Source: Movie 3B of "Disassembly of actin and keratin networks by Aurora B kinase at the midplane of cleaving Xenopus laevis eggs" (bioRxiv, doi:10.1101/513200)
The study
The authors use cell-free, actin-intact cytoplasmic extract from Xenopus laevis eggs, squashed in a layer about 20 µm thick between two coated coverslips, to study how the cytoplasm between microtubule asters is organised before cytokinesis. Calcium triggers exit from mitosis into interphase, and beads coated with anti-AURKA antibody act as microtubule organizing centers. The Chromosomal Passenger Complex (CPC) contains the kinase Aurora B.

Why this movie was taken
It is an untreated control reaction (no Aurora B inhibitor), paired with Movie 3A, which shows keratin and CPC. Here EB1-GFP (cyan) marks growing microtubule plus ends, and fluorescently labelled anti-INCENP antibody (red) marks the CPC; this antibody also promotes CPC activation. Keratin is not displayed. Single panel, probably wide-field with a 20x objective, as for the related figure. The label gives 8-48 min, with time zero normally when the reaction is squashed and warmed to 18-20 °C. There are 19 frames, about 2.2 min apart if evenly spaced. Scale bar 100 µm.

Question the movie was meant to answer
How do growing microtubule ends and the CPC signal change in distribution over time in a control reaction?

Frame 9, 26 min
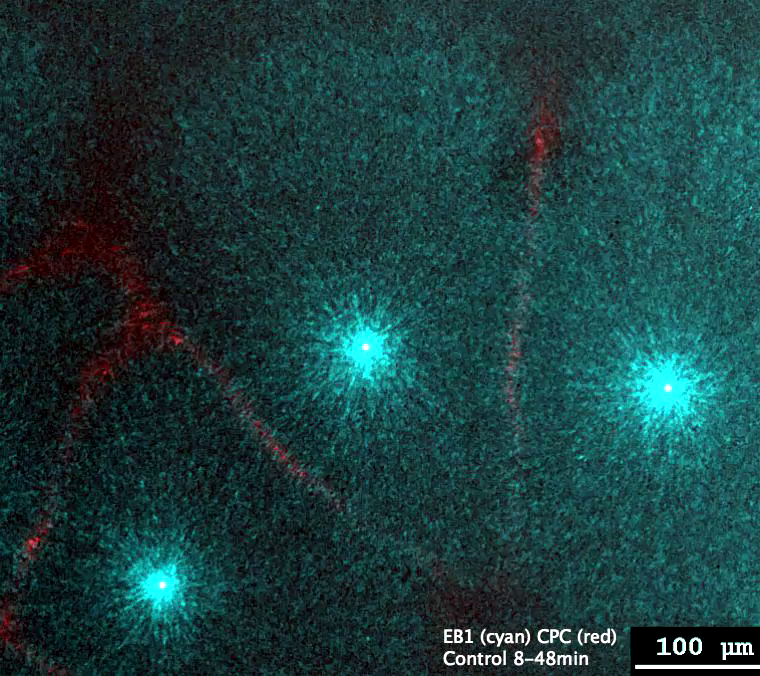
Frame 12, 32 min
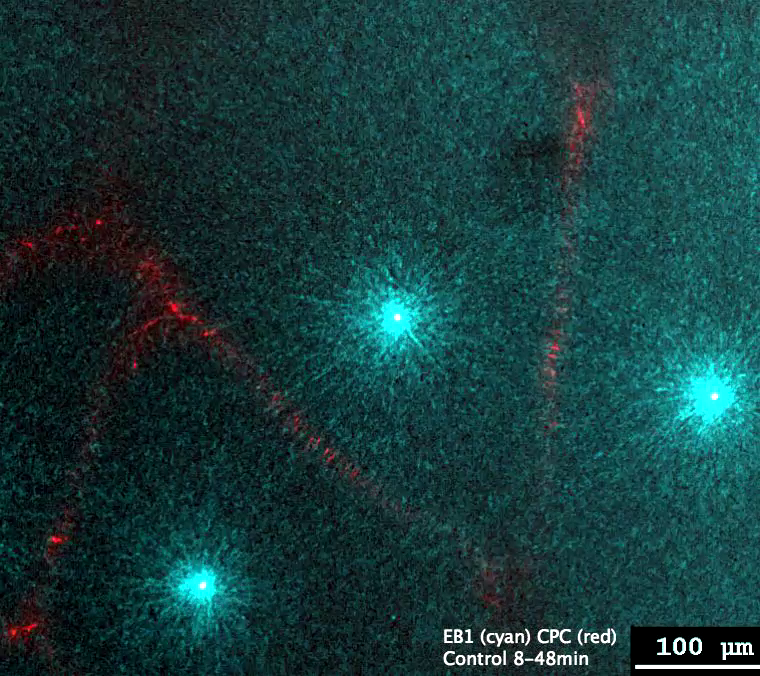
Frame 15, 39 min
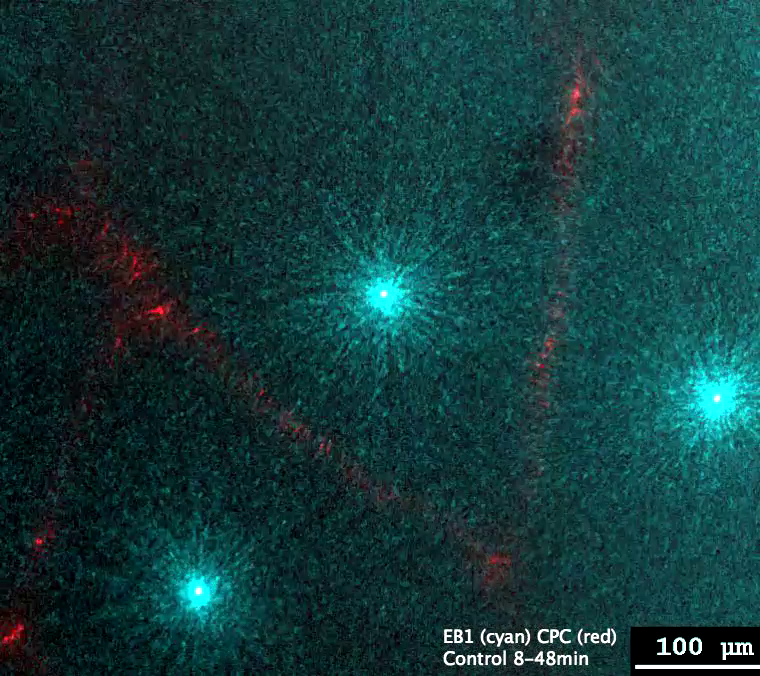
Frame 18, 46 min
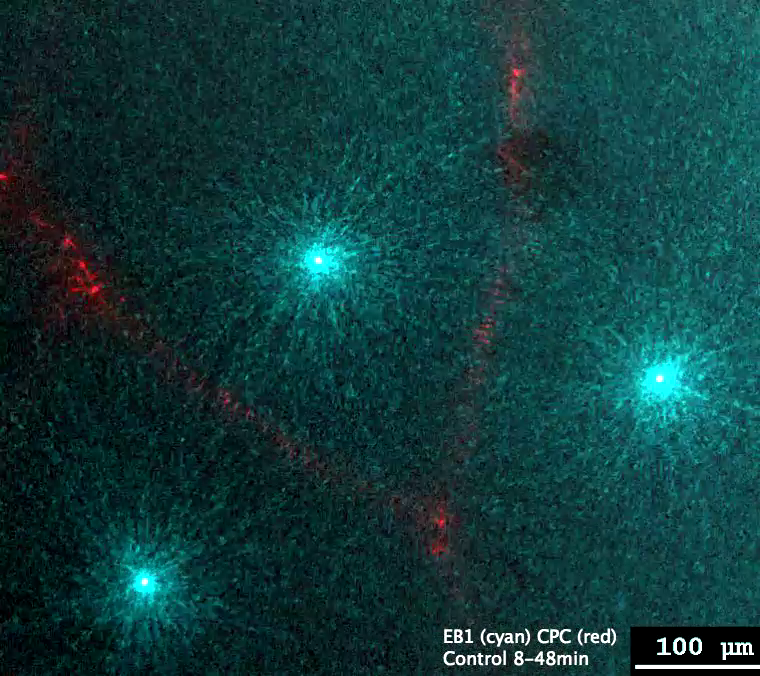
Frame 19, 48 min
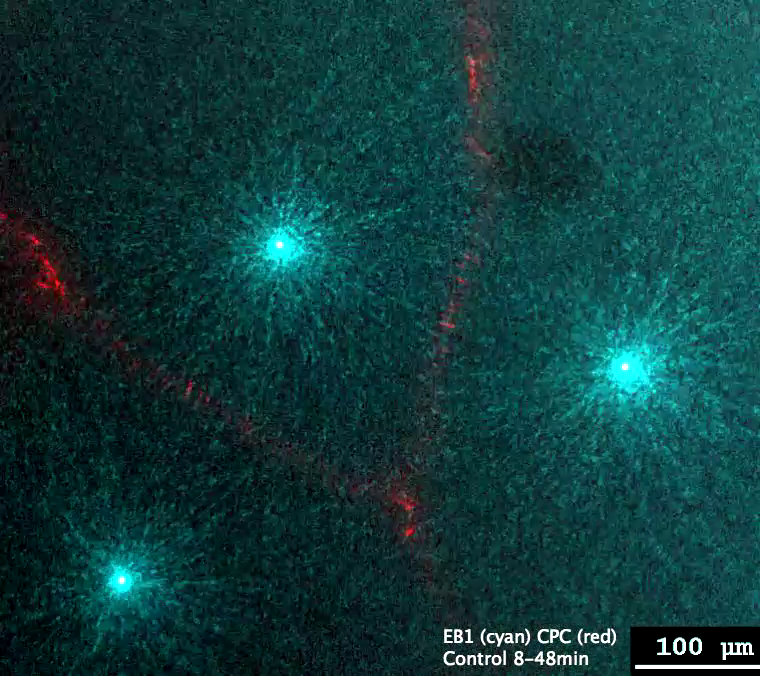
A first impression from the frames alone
Transverse CPC bars concentrate at the head-on meeting point of two asters and follow it as the asters move. The notes described the bars but not why they occupy only part of each boundary. On the central-right line the bars lie near the bead-bead midpoint at 30-35 min and are again near it at 48 min, after the beads have moved and the axis has tilted. On the lower-central line the clearest bars at 32-35 min are also near the bead axis. Farther along, the same lines look smoother or form irregular foci. Microtubules meet nearly antiparallel on the axis and more obliquely away from it, so bar formation may require favorable crossing angles or higher microtubule density. This would give one boundary two structural states set by geometry. Better focus or shorter distance to the beads could contribute.

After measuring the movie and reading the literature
Kinase bars stand out between facing asters
On both measured borders in one movie, the kinase complex is broken into crosswise bars more strongly near the straight line joining the two aster centres than far along the same border, but the movie does not show that the bars follow that line or why they form there.

Two parts of the original idea are not shown: that the bars follow the head-on point as asters move, and that microtubule crossing angle makes them.

What is seen is narrower. The border between two egg-extract asters carries a line of the chromosomal passenger complex (CPC), broken in places into short bars lying across it. I tracked the beads and straightened the two borders. On 2 of 2 borders, in 18 of 18 line-frames, bar contrast is higher within 40 px (32 µm) of the bead axis than at 90-150 px. These are repeated views of two lines, not 18 samples. Strong bars fall from 35 and 24 to 4 and 7 in successive 28 µm steps on the right, and from 32 and 26 to 11 and 9 on the lower line. The CPC line is brighter near the axis too, but contrast still falls with distance at matched brightness (0.26, 0.18, 0.10). Dimming the central strip to far-line brightness keeps its contrast clearly on the right; on the lower line the test is inconclusive in frames 11-12 and borderline in 15.

The enrichment is broad. The contrast maximum is within 40 px of the axis in only 9 of 18 line-frames, and on the right the 40-90 px zone wins in 3 of 9 frames.

Tracking is untested. The field moves more than 100 px and carries border and beads together. Bar patterns persist above chance in 7 of 9 steps on the right but 3 of 9 on the lower line, so material persistence is itself only partly shown. The brightest cluster slid 22-29 µm relative to the axis, which does not favour tight tracking.

Cause is untested. Angle, distance, density and order of contact change together. Far segments keep lower contrast at similar age, but their anisotropy rises with age, so maturation remains possible.

In the independent control Movie 1B, near exceeds far in 5 of 5 measured borders early, 3 of 5 mid and 4 of 5 late, with small late differences; brightness was not matched, and 2 of 7 pairs were left out. Movie 2B, with Aurora B inhibited, shows no CPC line by eye. Movie 3A, same field, shows matching bars in the keratin channel, from keratin or crossover.

The source already describes CPC on antiparallel boundary bundles and Figs 1-2 show punctate lines; Figs 3-6 were not opened. What is left as new is a modest spatial bias in a known structure. Nguyen 2014 and 2018 were not read. Decisive tests need labelled tubulin and many aster pairs with unequal spacing.

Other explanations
1) First contact/age: the signal is highest near s=0 early. Against: at 7-11 frames after onset, far contrast is 0.13 (n=14 windows) and near 0.25 (n=40). For it: far anisotropy rises from -0.04 to 0.20 with age, and in the right line anisotropy correlates with age (0.55; partial 0.49) more than with |s| (-0.35; partial -0.16). Not excluded, about 0.3.
2) Microtubule density or distance to beads: inseparable from angle here, about 0.3.
3) Brightness/noise: disfavoured in the right line; less firmly in the lower line, where the dilution interval reaches the real far value in frames 11-12 and nearly in 15. Untested in Movie 1B. About 0.1.
4) Focus: EB1 texture beside the line is nearly flat (right 0.090/0.097/0.102; lower 0.169/0.166/0.155); the proxy mixes focus with comet density. About 0.05.
5) Keratin or channel crossover: in Movie 3A the green bar profile follows red (0.84-0.90 at centre, three frames, right line), so keratin sits on bars or channels cross. Movie 1B, made without keratin probe, also has bars. About 0.05 as the cause of bars.

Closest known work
Nearest opened: 10.1101/513200 (source): same CPC-coated antiparallel bundles on aster boundaries; what is left as new is only the enrichment of bar contrast near the bead axis (2 of 2 lines). PMC7759381 (opened, keyword passages): CPC-positive zones between extract asters and co-movement of cytoplasmic networks, consistent with bars being carried; no bar position in passages read. PMC12516129 (opened, keyword passages): describes boundary bundles as linear parallel arrays recruiting Aurora B and MKLP1/2, citing Nguyen 2014; no angle dependence in passages read. PMC6533735 (opened, keyword passages): fission yeast microtubules meet obliquely and rotate into antiparallel bundles; different system. PMC6200392 and PMC6616649 (opened, keyword passages): PRC1/Kif4A overlaps in vitro; no aster boundaries. PMC10876603 (search abstract only): CPC condensates make parallel bundles. Nguyen et al. 2014 and 2018, the likeliest places for a prior report, did not appear in my searches and were not read.

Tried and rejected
Low-threshold peak counts (prominence 8) gave similar numbers on and off the line; the stricter prominence 18 was chosen after seeing this. Amplitude centroids were pulled by the left junction of the lower line. Anisotropy depends only weakly on |s| (partials -0.16, -0.25) and, in the right line, more on age (0.49). Far-segment drift was mostly at chance. Movie 3A red and main-movie red correlate only 0.54-0.58 although the field is the same, so display processing differs; 3A was not used as a replicate. The barasertib movie was judged by eye only; its bead pairs were not measured. Checks failed on import/syntax and were rerun.

